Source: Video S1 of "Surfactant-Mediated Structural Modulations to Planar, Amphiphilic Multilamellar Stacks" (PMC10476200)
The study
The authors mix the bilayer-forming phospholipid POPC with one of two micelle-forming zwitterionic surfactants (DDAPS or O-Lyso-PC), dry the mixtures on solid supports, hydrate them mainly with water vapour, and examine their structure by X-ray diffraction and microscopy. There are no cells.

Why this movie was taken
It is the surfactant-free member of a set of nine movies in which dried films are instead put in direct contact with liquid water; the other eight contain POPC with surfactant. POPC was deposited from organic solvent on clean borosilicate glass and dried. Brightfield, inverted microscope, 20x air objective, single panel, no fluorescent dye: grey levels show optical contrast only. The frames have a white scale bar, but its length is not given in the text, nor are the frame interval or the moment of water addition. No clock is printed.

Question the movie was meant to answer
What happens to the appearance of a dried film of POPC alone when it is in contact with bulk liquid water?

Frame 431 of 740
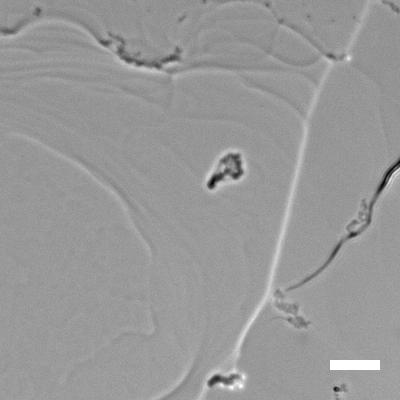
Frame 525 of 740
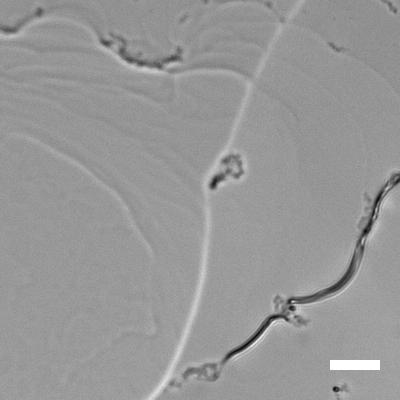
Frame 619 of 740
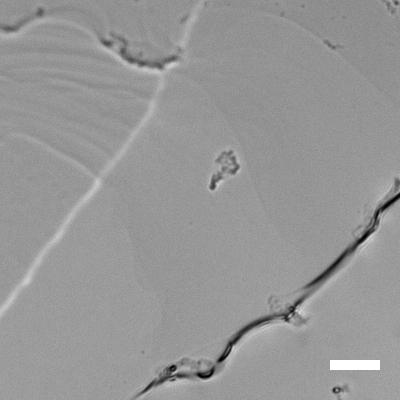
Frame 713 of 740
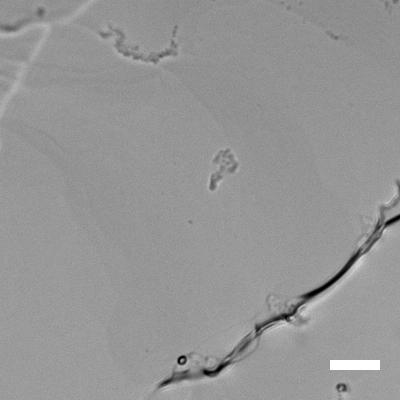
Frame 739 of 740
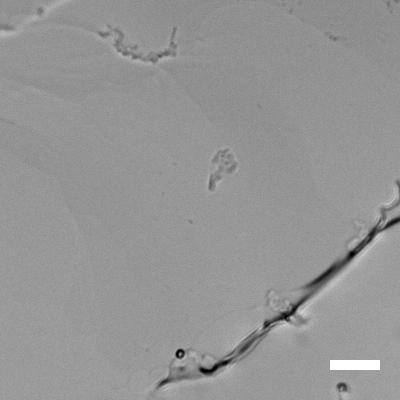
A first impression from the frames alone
Strand bow loads and relaxes in step with pinning and release of the distant front. Seen: the bow is deep while the front is held at the strand's aggregate (380-401), and nearly straight after release (431-443). It returns by 485 and eases by 507, after the front leaves the lower aggregate (about 481-483). It is deep again while the front is held at the central aggregate (525-549), and straight and pale by 591-612, after that release. It bows while the front works along the granule chain (633-717) and is straight again at 739. Inference: the front and strand may share a load through film tension or through pressure and flow in the water layer, so the strand would act as a built-in force gauge. The link is not perfect: the first easing starts before release, and the last release is less sharp. Chance overlap of two slow processes is possible.

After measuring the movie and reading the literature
Lipid strand flexes while a nearby wetting front sticks
In one field of one movie, a thread of wet lipid strung between clumps really bows and straightens while a nearby edge, probably spreading water, sticks and slips, but the timing does not show that one follows the other.

First, what went against the finding. The reader proposed that a lipid strand's bow loads while a distant front is pinned and relaxes at release. The tests this needs are a frame-by-frame correlation, matching of release times, and a repeat elsewhere. The correlation is not significant in the well-traced frames (r=-0.14, p=0.29 to frame 565; r=-0.31, p=0.08 to 583), although a planted coupling is found easily. Of three releases, one fits in part. No repeat was found in five other movies opened.

What is seen is real. In one field of flooded POPC, a bright line moves left in jumps, with speed peaks at 393, 449, 495, 545 and 583. A dark strand between aggregates moves by 10-20 px, while static features move at most 1.1 px in the windows tested. Aggregate contrast roughly halves as the line passes (29 to 15), so I infer a wetting front over dry film.

The strand's ends slide, so bow must be measured against them. So measured, it falls from 17.6 to 8.4 px while the front is still held, and loses the rest during and after the first release at about 427-433. It then stays near 11 px through most of the second slip, and near 10 px for about 20 frames after the third. Three of five speed peaks are followed within ten frames by an inward bow peak, but twelve such peaks exist and the match is at chance level (p=0.24).

Some results lean the other way. Every zero-lag correlation is negative. The lower front and inward bow both peak at 429. The cruder position trace gave an event match of p=0.025, and including frames to 619 gave p as low as 0.025, but that range includes badly traced frames.

Two neighbouring segments of the strand move together (r=0.73). They may be continuous, so shared tension and shared flow cannot be told apart. In S8, a lipid edge beside a drop boundary straightens, bows again and relaxes while the boundary moves about 1 px or less per ten frames. Composition and geometry differ, so this shows only that edges can flex without a front slip.

My reading is loosely related wetting and strand flexing; the cause is untested. A force gauge is not supported; weak flow coupling is not excluded. The source passages, supplement, Figure S3 and Figure 8 do not describe the event. Contact-line pinning and depinning is known (PMC10053025); what is left as new is one uncontrolled coincidence.

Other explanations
A. Front and strand share a mechanical load, strand as force gauge: predicts bow held in pinning and lost at release. 1 of 3 releases fits in part; about half the bow was lost before it; the other two show a delay of about 20 frames. About 0.08.
B. Weak flow or pressure coupling through the water layer: predicts small inward moves after slips and joint motion of segments. 3 of 5 slips have an inward sagitta peak within 10 frames, not distinguishable from chance (p=0.24); segments do move together, though they may be physically continuous. About 0.22.
C. Artefact of drift, focus or splicing: drift at most 1.1 px against 10-20 px; no repeated frames. About 0.03. Peak heights in the fixed-chord trace are partly an anchor artefact. Focus was judged by eye only.
D. A common outside driver (evaporation, vibration, air flow): cannot be separated. About 0.05.

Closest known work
Nearest opened: PMC10053025 (passages), through-drop imaging of advancing and receding contact lines with pinning/depinning sequences on pillars. Same: a stick-slip contact line. Different: no lipid film and no neighbouring strand. PMC10476200 (source; passages and SI read): same movie, event not described. Abstract only: PMC4667246, sawtooth pinning force on a simulated stick-slip contact line; PMC5102442, pinning sites in rupturing supported double bilayers. Left as new: only the coincidence of a flexing lipid strand beside such a front in POPC; coupling is not shown. Eight keyword searches make absence weak evidence.

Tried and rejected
Fixed-chord bow with a misplaced lower anchor (a check failed to run): kept only for whole-strand position. Front rows 150-180 locked on the central aggregate and were dropped. Event p=0.025 set aside because it became 0.24 with the sagitta. Level correlation r=-0.65 at 12-14 frames lag (lag-searched p=0.036; log speed p=0.033) set aside because it depends on frames after 585, where the ridge trace jumps; to 583 it is not significant. This favours my reading, so it is stated. In S8 contact-line rows 140, 155 and 200 mis-tracked, and lipid-edge rows 110 and 125 are noisy at 497-530, so that control also rests on viewing. The strand at frames 329-359 was still by eye with no front slip in view: uninformative. Strands at other fronts in this movie could not be tested because the field is moved.

